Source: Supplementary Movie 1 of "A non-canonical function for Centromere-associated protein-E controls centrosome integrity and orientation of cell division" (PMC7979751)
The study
The authors tagged both copies of the CENP-E gene in human hTERT-RPE1 cells with an auxin-inducible degron, so that adding auxin (IAA) destroys the protein within about an hour, and they examine what its rapid loss does to the cells.

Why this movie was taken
It compares living CENP-E-AID cells without auxin (label -IAA, CENP-E present) and with auxin (label +IAA, CENP-E degraded). Green is H2B-GFP, a histone marking chromatin; the grey image appears to be transmitted light. The file opens with -IAA and ends with +IAA, apparently two clips of different fields shown one after the other, so the label change is not an event in one cell. Cells were synchronised with thymidine, with IAA added at release, and filmed from about 7 h after release on a confocal microscope (20x). By the methods, z-stacks (4 µm slices) were taken every 4 min and projected for figures. No clock or scale bar is visible in the frames supplied.

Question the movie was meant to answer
How do the chromosomes behave and how are divisions oriented through mitosis, with and without CENP-E?

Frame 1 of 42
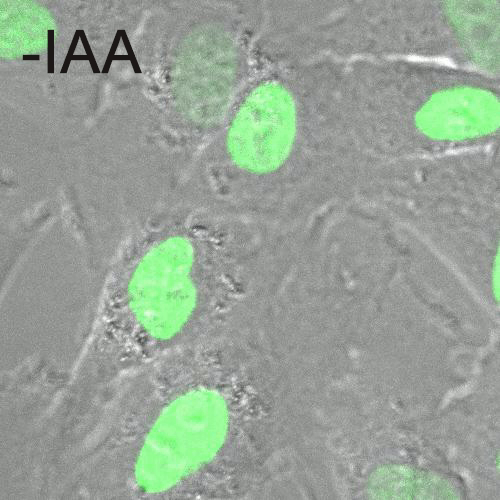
These RPE1 cells, an epithelial line from human retina, are being followed toward mitosis after release from thymidine, which holds cells around S phase. In a normal division the chromatin condenses, the nuclear envelope breaks down, and spindle microtubules capture each chromosome by its kinetochores. CENP-E is a kinesin that sits on kinetochores and, from other work, walks toward microtubule plus ends, carrying chromosomes stranded near the poles to the spindle equator and helping to keep them attached (PMC7475649). Once every kinetochore is attached, the checkpoint allows the sisters to separate, along an axis set by how the spindle lies in the cell. Degrading CENP-E within about an hour tests which of these steps need it; this clip, without auxin, is the baseline with the motor present.

No cell in view is clearly in mitosis. H2B-GFP fills smooth-edged, oval nuclei, one of them indented, with no separate chromosomes or metaphase plate, and the cells lie flat and spread, with granular organelles gathered around the nuclei. About 7 h after release, many are probably in late S or G2, though the frame cannot show this. Nuclei differ widely in brightness, probably because cells express different amounts of H2B-GFP. The brightest, including the indented one, are mostly saturated, so early prophase there could be hidden.

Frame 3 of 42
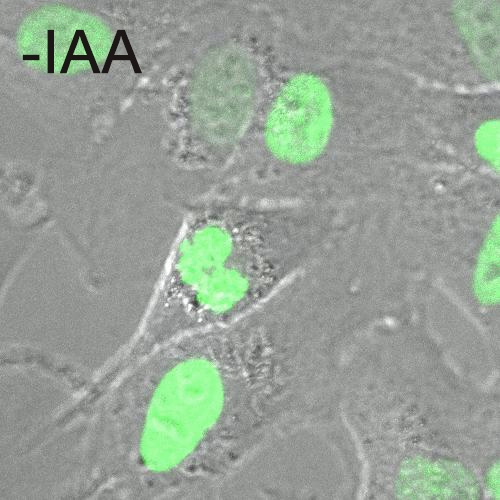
The cell with the indented nucleus is entering mitosis, and its chromatin is condensing. Over two frames (about 8 min if each is one 4-min time point) its smooth H2B-GFP outline turns knobbly, then shrinks by about a quarter into a ragged, deeply notched mass, as expected when condensing chromosomes project individually. It is now in late prophase or early prometaphase. The nuclear envelope has probably just broken down, but it is unlabelled. The notch may be where a centrosome and its microtubules press in; in other cells, dynein pulling there helps tear the envelope.

The cell body is rounding at the same time: its margins draw in and become highly refractile, organelles crowd around the chromatin, and a long tapered tail remains. Actomyosin contraction and loosened adhesions probably drive this, making room for a spindle. Most other nuclei in view stay smooth and in interphase, but a dimmer nucleus at the field's edge looks grainy and may be in early prophase.

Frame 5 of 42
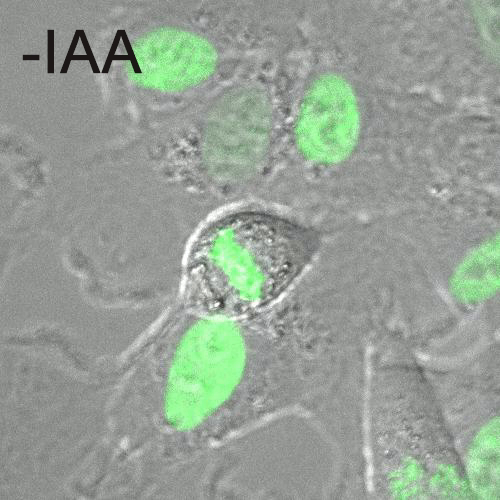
The mitotic cell, with CENP-E present, has gathered its chromosomes onto a metaphase plate within two frames (about 8 min at 4 min each). Halfway through, an arm of chromatin still juts from one side of the notched mass; by now it has joined a compact bar with no H2B-GFP visible near either pole. Kinetochore-microtubule capture and motors, probably including CENP-E, would drive this congression, though neither is labelled.

The plate is seen edge-on, so the spindle lies roughly parallel to the substrate. Its inferred axis runs between the tail and the opposite pointed end, along the cell's former long axis. In other cells, retraction fibres guide this alignment through cortical dynein. The body has rounded further, and organelles leave a clearer zone beside the plate, probably the spindle.

A second cell at the field's edge, whose nucleus was already grainy, is entering mitosis: its chromatin has become clumped and deeply notched as its margins narrow.

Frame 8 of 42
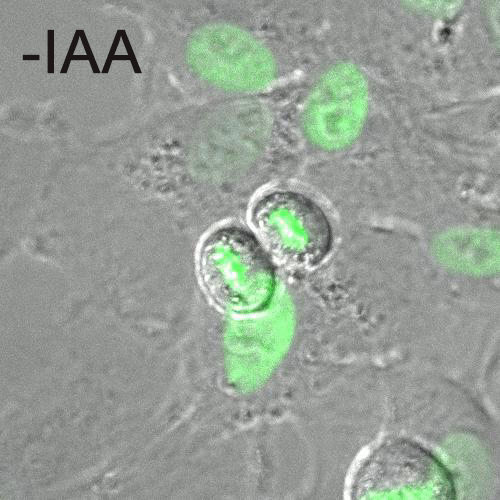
The cell with CENP-E present has separated its chromosomes and divided into two. The edge-on plate persists for one more frame, then looks like a broad, round disc, and by now two rounded daughters sit side by side, each with a compact, roughly parallel bar of chromatin. Such separation normally follows checkpoint release: APC/C activates separase, which cuts the cohesin joining sisters, and RhoA-driven actomyosin then closes the furrow.

The round stage probably means the spindle rolled or tilted, exposing the plate's face, though two early-anaphase sets overlapping in projection could look similar. A tilted early anaphase would better fit full furrowing within one 4-min step, unless the frames are spaced more widely. Either way, the daughters separate close to the earlier inferred spindle axis. No lagging chromosome is evident, though a neighbour's nucleus overlaps one daughter.

The second mitotic cell has rounded up, with its chromatin gathering into a dense band partly outside the field, consistent with congression.

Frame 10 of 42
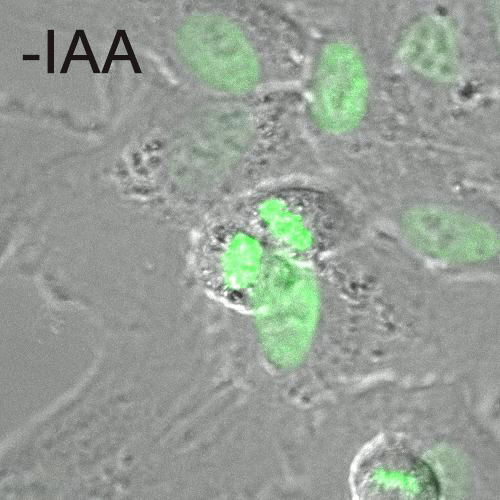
The two daughters are leaving mitosis and settling back onto the substrate. Over about 8 min (at 4 min per frame), their refractile rims fade and their margins spread, while the compact chromatin bars thicken into broader masses. As Cdk1 activity falls, cells normally relax the mitotic cortex, rebuild adhesions, decondense chromatin and reassemble the nuclear envelope. The broadening is therefore probably early nuclear reformation, although one mass also turns, and a tilted view would widen it too. The sister masses draw slightly closer and lose their parallel arrangement, as expected when flattening cells are no longer held apart by an anaphase spindle. No stray chromatin is evident, but neither the envelope nor a midbody can be resolved.

The second mitotic cell has probably entered anaphase or early telophase. Its H2B-GFP band is now shorter and has shifted toward the visible pole as the body narrowed, and neighbouring nuclei do not shift enough to explain this. Its sister set would lie outside the field, so a reoriented metaphase plate remains possible.

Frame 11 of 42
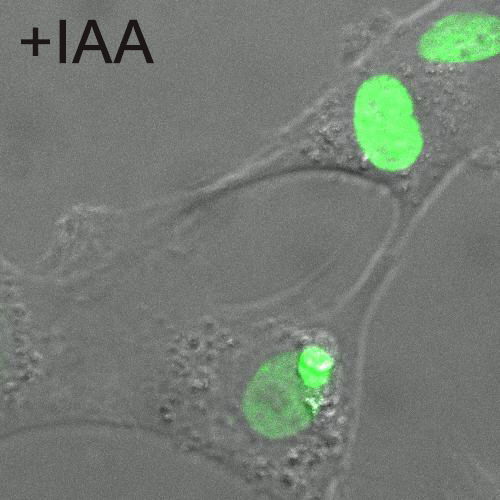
These are different cells, now with CENP-E degraded, and the main ones in view are in interphase, so this is a new starting point and not a sequel to the division just seen. Auxin was added at thymidine release, so CENP-E should have been gone for hours, although the motor itself is unlabelled. The cells remain flat and spread, with smooth nuclei, which fits other work showing that CENP-E accumulates in G2 and acts mainly in mitosis. The brightest nucleus, with a shallow indentation, is near saturation, so early condensation could be hidden.

Beside a dimmer nucleus lies a small, compact, very bright chromatin body with granular material next to it. It could be a micronucleus, but its density suggests engulfed apoptotic debris. Without seeing its origin, I would not blame CENP-E loss.

The cells are sparser and more drawn out than before; since cell shape and adhesion guide spindles, that could confound comparison of division orientation.

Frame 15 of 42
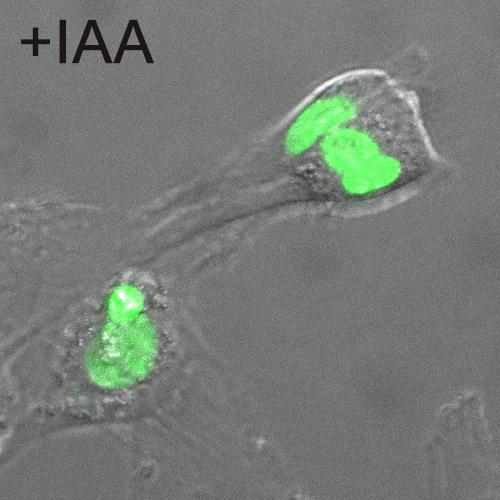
The cells without CENP-E are contracting, and the brighter one is probably beginning to enter mitosis, although no separate chromosomes are visible yet. The upper cytoplasm shortens, and its far side draws in abruptly at the last step into a refractile, curved margin, carrying both bright nuclei along its long axis. The indented nucleus turns, bends, shrinks in outline and gains a deep waist, much like the notched nucleus of the control cell as it entered mitosis. It still keeps a smooth edge and small dark gaps, so it would be in prophase at most. Migration, with adhesions at the cell's rear releasing under actomyosin tension and the cytoskeleton squeezing the nucleus, could look similar. No boundary is visible between the two nuclei: this could be one binucleate cell or two overlapping cells, which matters for reading any later division.

The compact chromatin body stays with the dimmer nucleus and shifts around it, so it travels inside or attached to that cell; engulfed debris or a micronucleus both remain possible. These displacements seem large for 4-min steps, suggesting the frames are spaced more widely.

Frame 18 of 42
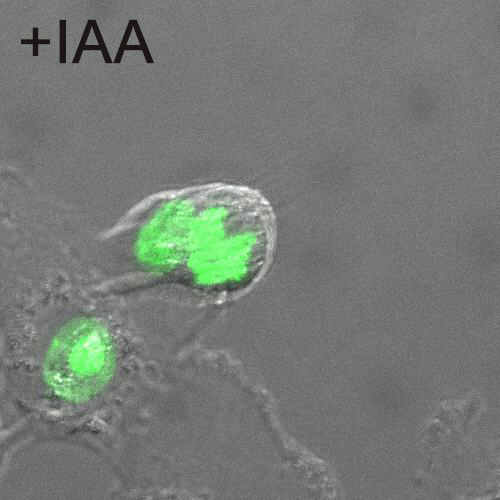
The brighter cell without CENP-E is entering mitosis, so its chromatin is condensing and its body rounding without the motor, as expected for a kinesin that acts later at kinetochores. Its waisted nucleus loses its smooth outline and dark gaps, then becomes a jagged, deeply notched mass, much like the control cell in late prophase or early prometaphase. Envelope breakdown is likely but unlabelled, and no plate has formed. The earlier contraction and nuclear bending were therefore probably part of mitotic entry.

As its margin draws in, leaving fine fibres on the vacated side, the body is pulled along its shortening tail, probably by actomyosin tension against remaining adhesions.

The adjoining nucleus turns dimmer and patchier but keeps a broadly rounded outline. Nuclei sharing cytoplasm usually condense together, so this favours two overlapping cells, though delayed condensation remains possible. In the neighbouring cell, the compact chromatin body now overlies or underlies the nucleus.

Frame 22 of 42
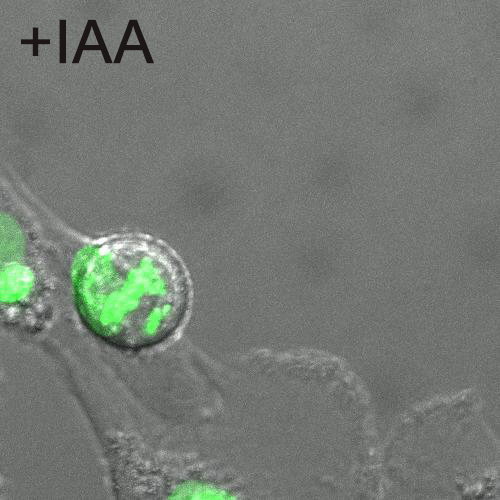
Without CENP-E, this cell builds a spindle and aligns most of its chromosomes, but leaves some stranded. Its jagged chromatin resolves into a plate by frame 20, about as fast as in the control, while two or so clumps stay apart on one side, probably near a pole, and have not joined by now. This fits CENP-E's known role of carrying polar chromosomes along microtubules to the equator; most others can align by direct bi-orientation and other motors. Anaphase has not begun. Checkpoint signalling from unattached kinetochores may be holding it, though the wait is still short.

The plate swings by tens of degrees over two frames, and the clumps swing with it, so the whole spindle is probably rotating in the now-rounded cell.

The dimmer chromatin stays put as the plate turns, moulded into a crescent along the margin. With a doubled rim, this favours a second cell pressed against or wrapped around the mitotic one. Next door, the compact body has slid off the nucleus into vesicle-rich cytoplasm, which favours engulfed debris.

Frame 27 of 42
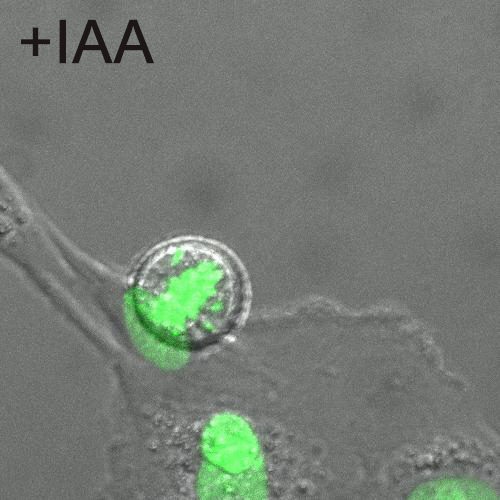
Without CENP-E, the cell stays in a prometaphase-like state: its spindle holds most chromosomes at the equator, but stranded ones persist and anaphase has not begun. The control separated its sisters within about three frames of forming a plate; this cell has waited seven, about 28 min at 4 min each. That strengthens the case for checkpoint signalling from poorly attached kinetochores, though Mad2 and APC/C activity are not visible.

The plate opens into a broad, ragged mass, then narrows to a bar again. This reversibility favours the spindle tilting and rolling back, although temporary chromosome scattering could look similar. Small clumps now lie on both sides of the plate, probably near both poles; the newly separate one may have been hidden earlier or have slipped from the equator.

The dimmer nucleus now extends, smooth-edged, beyond the mitotic cell's rim. It therefore probably belongs to a flat interphase cell beneath, rather than one wrapped around it.

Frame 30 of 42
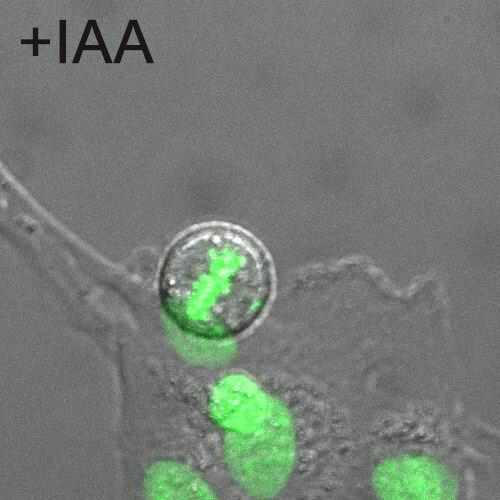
Without CENP-E, the cell is still clearing stranded chromosomes from its spindle, slowly and one at a time, and anaphase has not begun about 40 min after the plate formed (at 4 min per frame). Of the two clumps on one side, one merges with the plate early in the interval. The clump on the opposite side holds its position, then disappears just as a short arm appears on the nearest end of the plate, so it has probably congressed, although it could have moved out of focus. In other cells, chromokinesins and direct bi-orientation can eventually align chromosomes without CENP-E.

One clump remains off the plate, near the cell margin and probably behind or beside a pole. Even a single unattached kinetochore can sustain checkpoint signalling, which would explain the continued wait.

The plate narrows to a thin, edge-on bar with a slight waist, through spindle rolling, tighter alignment or both, and stands a little steeper. The cell beneath keeps its smooth interphase nucleus.

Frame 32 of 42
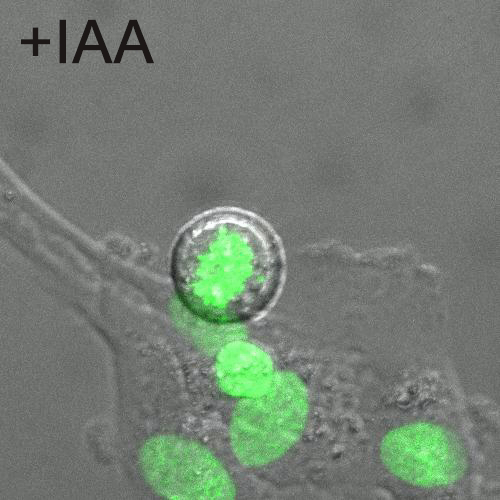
Without CENP-E, the cell is still before anaphase, as far as the frames show, and its spindle is probably tilting again. About 48 min after the plate formed (at 4 min per frame), the plate first tightens into a straight bar, losing its waist, then opens within one frame into a broad, ragged mass. The last stranded clump persists: it keeps its distance from the plate while the bar is thin, then looks smaller, dimmer and somewhat closer. A single tilt would explain both changes, exposing the plate's face while foreshortening the distance to the pole, so the approach is not good evidence of congression.

Chromosomes could instead be losing alignment, or two early-anaphase sets could overlap, as I considered for the control. The cell remains round with no furrow, and the earlier opening reversed, so tilting remains likelier. Continued checkpoint signalling from the stranded chromosomes would explain the wait.

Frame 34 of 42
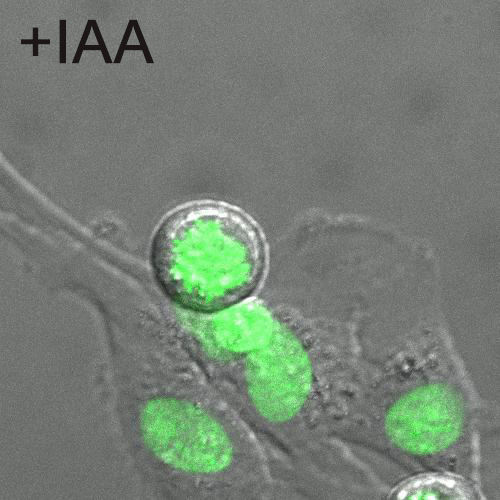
Without CENP-E, the spindle has probably tipped nearly onto its end, so its axis now points toward and away from the substrate, while the cell still shows no sign of anaphase about 56 min after the plate formed (at 4 min per frame). The plate broadens over two steps into a round, ragged-edged disc while the cell's outline stays circular, which favours progressive tilting. Chromosome scattering could also contribute, and sister sets stacked end-on would be hard to exclude.

The last stranded clump is gone from view within one step. A pole lying above or below the plate would hide it, so I would not call this congression. The control cell also showed a round stage just before dividing, so tipping alone is not a CENP-E phenotype. Weak anchoring of astral microtubules in a fully rounded cell could allow it.

The flat neighbours crowd toward the mitotic cell, their nuclei still smooth. Another rounded, refractile cell containing H2B-GFP comes into view at the field's edge and is probably mitotic.

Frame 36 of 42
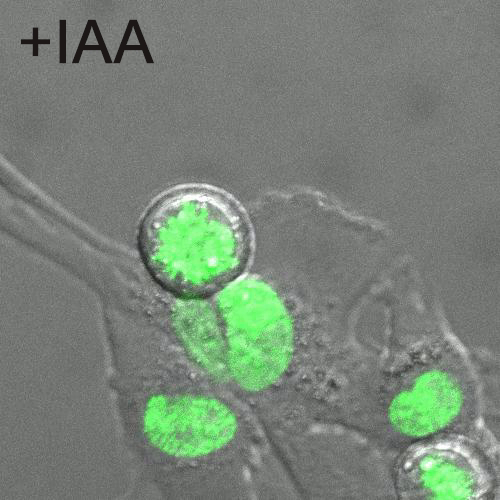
Without CENP-E, the cell is holding its spindle nearly upright instead of passing briefly through that pose, and it still shows no anaphase about 64 min after the plate formed (at 4 min per frame). Its chromatin stays a broad, fringed disc in both new frames, with only the projecting arms rearranging, and the cell remains circular with no furrow. The control's round stage lasted about one frame before division. In other cells, Plk1 at a spindle pole is thought to lower cortical LGN, and so dynein, when the pole lies close to the cortex (PMC6240335), and chromosomes stuck near a pole can also disturb spindle positioning; either could apply here, though none of these is labelled. A bright spot over the disc is a refractile granule rather than chromatin, so the stranded clump can no longer be followed.

Two flat neighbours are probably entering prophase: their nuclei shrink slightly and brighten by nearly a third, one turning knobbly at its edge and the other notched, while an oval interphase nucleus between them does not brighten. At the field's edge, the second rounded cell now shows condensed chromatin as a ragged band, with a clump at one end that might be misaligned.

Beneath the first cell, the dim nucleus and a small, bright, round one slide apart, so they are layered and separate. The round one has stayed with the larger oval nucleus since it came into view, so those two may share one cell.

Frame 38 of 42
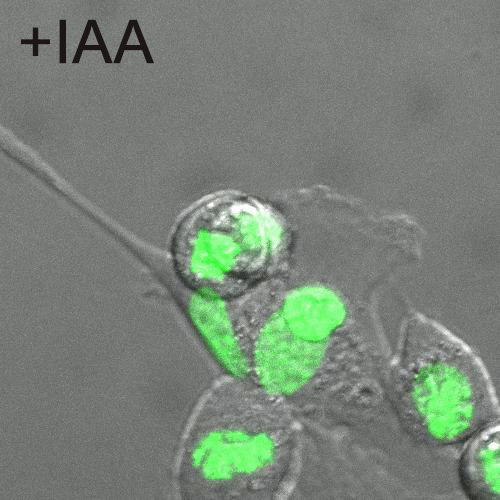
Without CENP-E, the cell has finally entered anaphase and is dividing obliquely, with one daughter partly above the other. The upright plate first tightens into a smoother disc with a small central gap, as in a plate viewed from a pole. One step later it has become two chromatin masses, one sharp and one blurred beneath overlapping refractile rims, so they lie at different depths. The control's daughters settled side by side; here the tipped spindle has probably carried its orientation into division. Anaphase comes about 72 min after plate formation (at 4 min per frame), against roughly three frames in the control. The checkpoint was probably satisfied once the last chromosomes attached, but slippage, or a chromosome hidden by blur, cannot be excluded.

The two neighbours that began condensing go further into mitosis as their margins draw in. One nucleus resolves into coarse threads within a still rounded outline, as in late prophase. The other becomes a ragged band in a rounding cell, so its envelope has probably broken down.

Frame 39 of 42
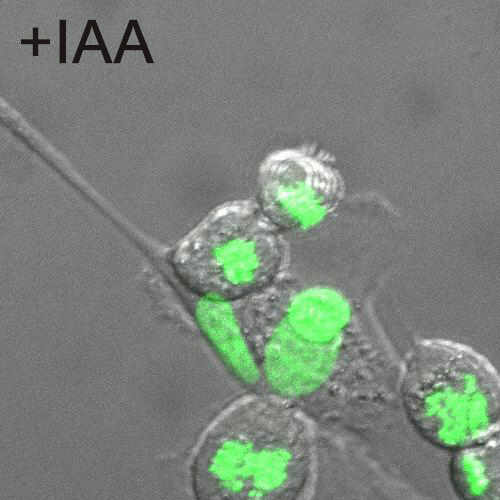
Without CENP-E, the divided cell has completed furrowing and its daughters are moving apart at different heights. The overlapping pair resolves within one step into two bodies joined at a narrow contact. The daughter nearer the tail looks less refractile and is drawn to a point where the tail fibre meets it, so it is probably tethered there, whether or not it is re-adhering. Its sister stays round and bright-rimmed, displaced over the neighbour's thin lamella, so it is probably still raised and poorly attached. This supports an oblique division, with the upper daughter now tipping or sliding off its sister. The upper one's smaller outline probably reflects that pose rather than unequal division, because the lower one is about 0.8 of the mother's diameter, close to what halving a sphere predicts. Both chromatin masses remain compact, and no lagging chromatin is evident between them, though a midbody cannot be resolved.

The two neighbours round up further as their chromatin breaks into ragged, scattered clumps, so both are now in prometaphase and their envelopes have probably broken down. It is too early to call any outlying clump misaligned. The cell at the field's edge shows a narrower bar, consistent with an edge-on plate, though one anaphase set is possible.

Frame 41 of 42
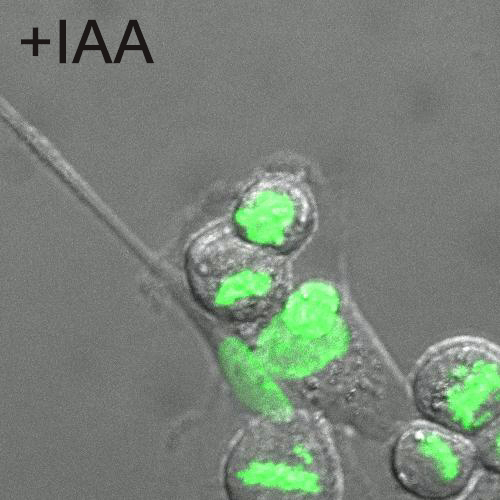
A second cell without CENP-E now repeats the alignment defect. The neighbour below the divided pair gathers its scattered chromosomes into an edge-on plate within about 8 min (at 4 min per frame), but leaves a small cluster to one side, probably toward a pole. Most kinetochores therefore still bi-orient without the motor. The cluster may yet congress, so only its persistence would match the first cell's delay. The other prometaphase neighbour is drawing its clumps into a broad, oblique, still ragged band.

The first cell's daughters move back together and overlap again, while a thin veil of cytoplasm spreads around the raised one. This is probably early re-spreading, though the veil could belong to the cell beneath. The lower daughter first loses its point and rounds up, so it has not yet flattened. Both chromatin masses stay compact.

The cell at the field's edge has divided into two small, rounded bodies, each with chromatin, joined by a thin bridge when first seen; its narrow bar was probably one anaphase set. They lie side by side, suggesting that oblique division is not inevitable without CENP-E. It was already round and condensed when it came into view, about six frames before this division, so any delay cannot be measured.

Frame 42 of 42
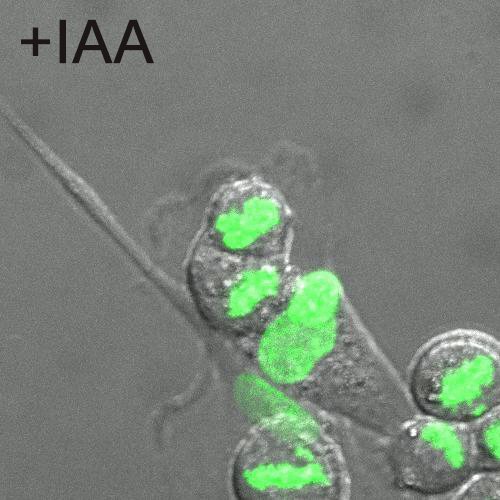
Without CENP-E, the first cell's daughters are leaving mitosis and coming down to a similar level, so an oblique division need not leave one daughter stranded above the other. The raised daughter loses its bright, round rim and presses broadly against its sister, with only a thin boundary between them. Its chromatin becomes a smoother, lobed mass, consistent with early nuclear reformation, though a changed viewing angle contributes. Falling cortical tension and renewed adhesion would drive this settling. A ruffled veil reaches further out, but its owner remains unclear.

The cell below keeps its off-plate cluster as its plate tightens, while the other mitotic neighbour compacts its band but leaves a small clump near the margin. Incomplete alignment therefore recurs, though the movie ends too soon to show whether these cells also delay anaphase. Across these few cells, CENP-E loss spares plate formation and segregation but impairs complete congression; its effect on division orientation is less certain, with one oblique division and one side by side.

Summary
Spindle microtubules capture chromosomes by their kinetochores and bring them to the equator; the checkpoint normally delays anaphase until all are attached. Times assume 4 min per frame, though spacing may be wider. With CENP-E present, one RPE1 cell condensed its chromatin by frame 3, formed a plate by frame 5, and divided by frame 8, about 12 min later. Its daughters were re-spreading by frame 10.

The second clip follows different cells, without CENP-E. One entered mitosis around frames 15–18 and formed a plate by frame 20, so most chromosomes aligned at near-control speed. A few clumps stayed off the plate; some probably joined it around frames 27–30, and at least one persisted to frame 32. The spindle rotated and tilted until its axis stood nearly upright (frames 34–36). Anaphase came at frame 38, about 72 min after plate formation, probably because checkpoint signalling persisted. The daughters settled by frame 42. Two neighbours entered prophase around frame 36 and also showed chromatin off their plates, while a third cell divided by frame 40.

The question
The movie answers this partly. Chromosome behaviour is the clearer half: the control forms a compact plate and divides promptly (frames 5–8), whereas without CENP-E most chromosomes align but some remain stranded (frames 22–32), and anaphase is greatly delayed (frame 38). This fits other RPE1 work, where cells lacking CENP-E activity keep several polar chromosomes and stay longer in mitosis (PMC12540731). Off-plate chromatin recurs in two neighbours (frames 41–42), but only one delay is followed from start to end. Orientation is less certain. The control's daughters lie side by side (frames 8–10); one cell without CENP-E divides obliquely after prolonged tilting (frames 34–39), but another pair probably lies side by side (frames 40–41). Few cells, different crowding and unlabelled spindles prevent a general conclusion.

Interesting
The delayed cell, which tilted, lay over an interphase neighbour (frames 27–36). Poor substrate adhesion may have freed its spindle, or the long wait may simply have given it time to tilt; a control daughter also overlapped a neighbour. Alternatively, CENP-E loss may weaken the poles: knockout HeLa cells show dispersed centrosomal γ-tubulin (PMC11693568), which could leave too few astral microtubules to hold the spindle flat. Isolated cells on adhesive micropatterns, with labelled tubulin and γ-tubulin and a control metaphase arrest, would separate these causes.

Stranded clumps seemed to join the plate one at a time (frames 27–30), suggesting slow rescue without CENP-E. In RPE1 cells without CENP-E activity, centrosomes hold back the start of congression rather than its speed (PMC12540731), and in other cells the chromokinesin Kid helps (PMC7475649). I am moderately confident, since focus could hide clumps. Kinetochore tracking in three dimensions with chromokinesin depletion, plus Mad2 imaging, would test this and whether anaphase follows the last attachment.

A compact chromatin body moved around an interphase nucleus, then into vesicle-rich cytoplasm (frames 11–22). Engulfed apoptotic debris seems likelier than a micronucleus, with low confidence. In another cell, a larger bright, round body stayed with an oval nucleus to the end (frames 23–42), perhaps a second nucleus from an earlier failed division. Lamin, LAMP1 and cleaved-caspase staining, with earlier filming, would distinguish them.

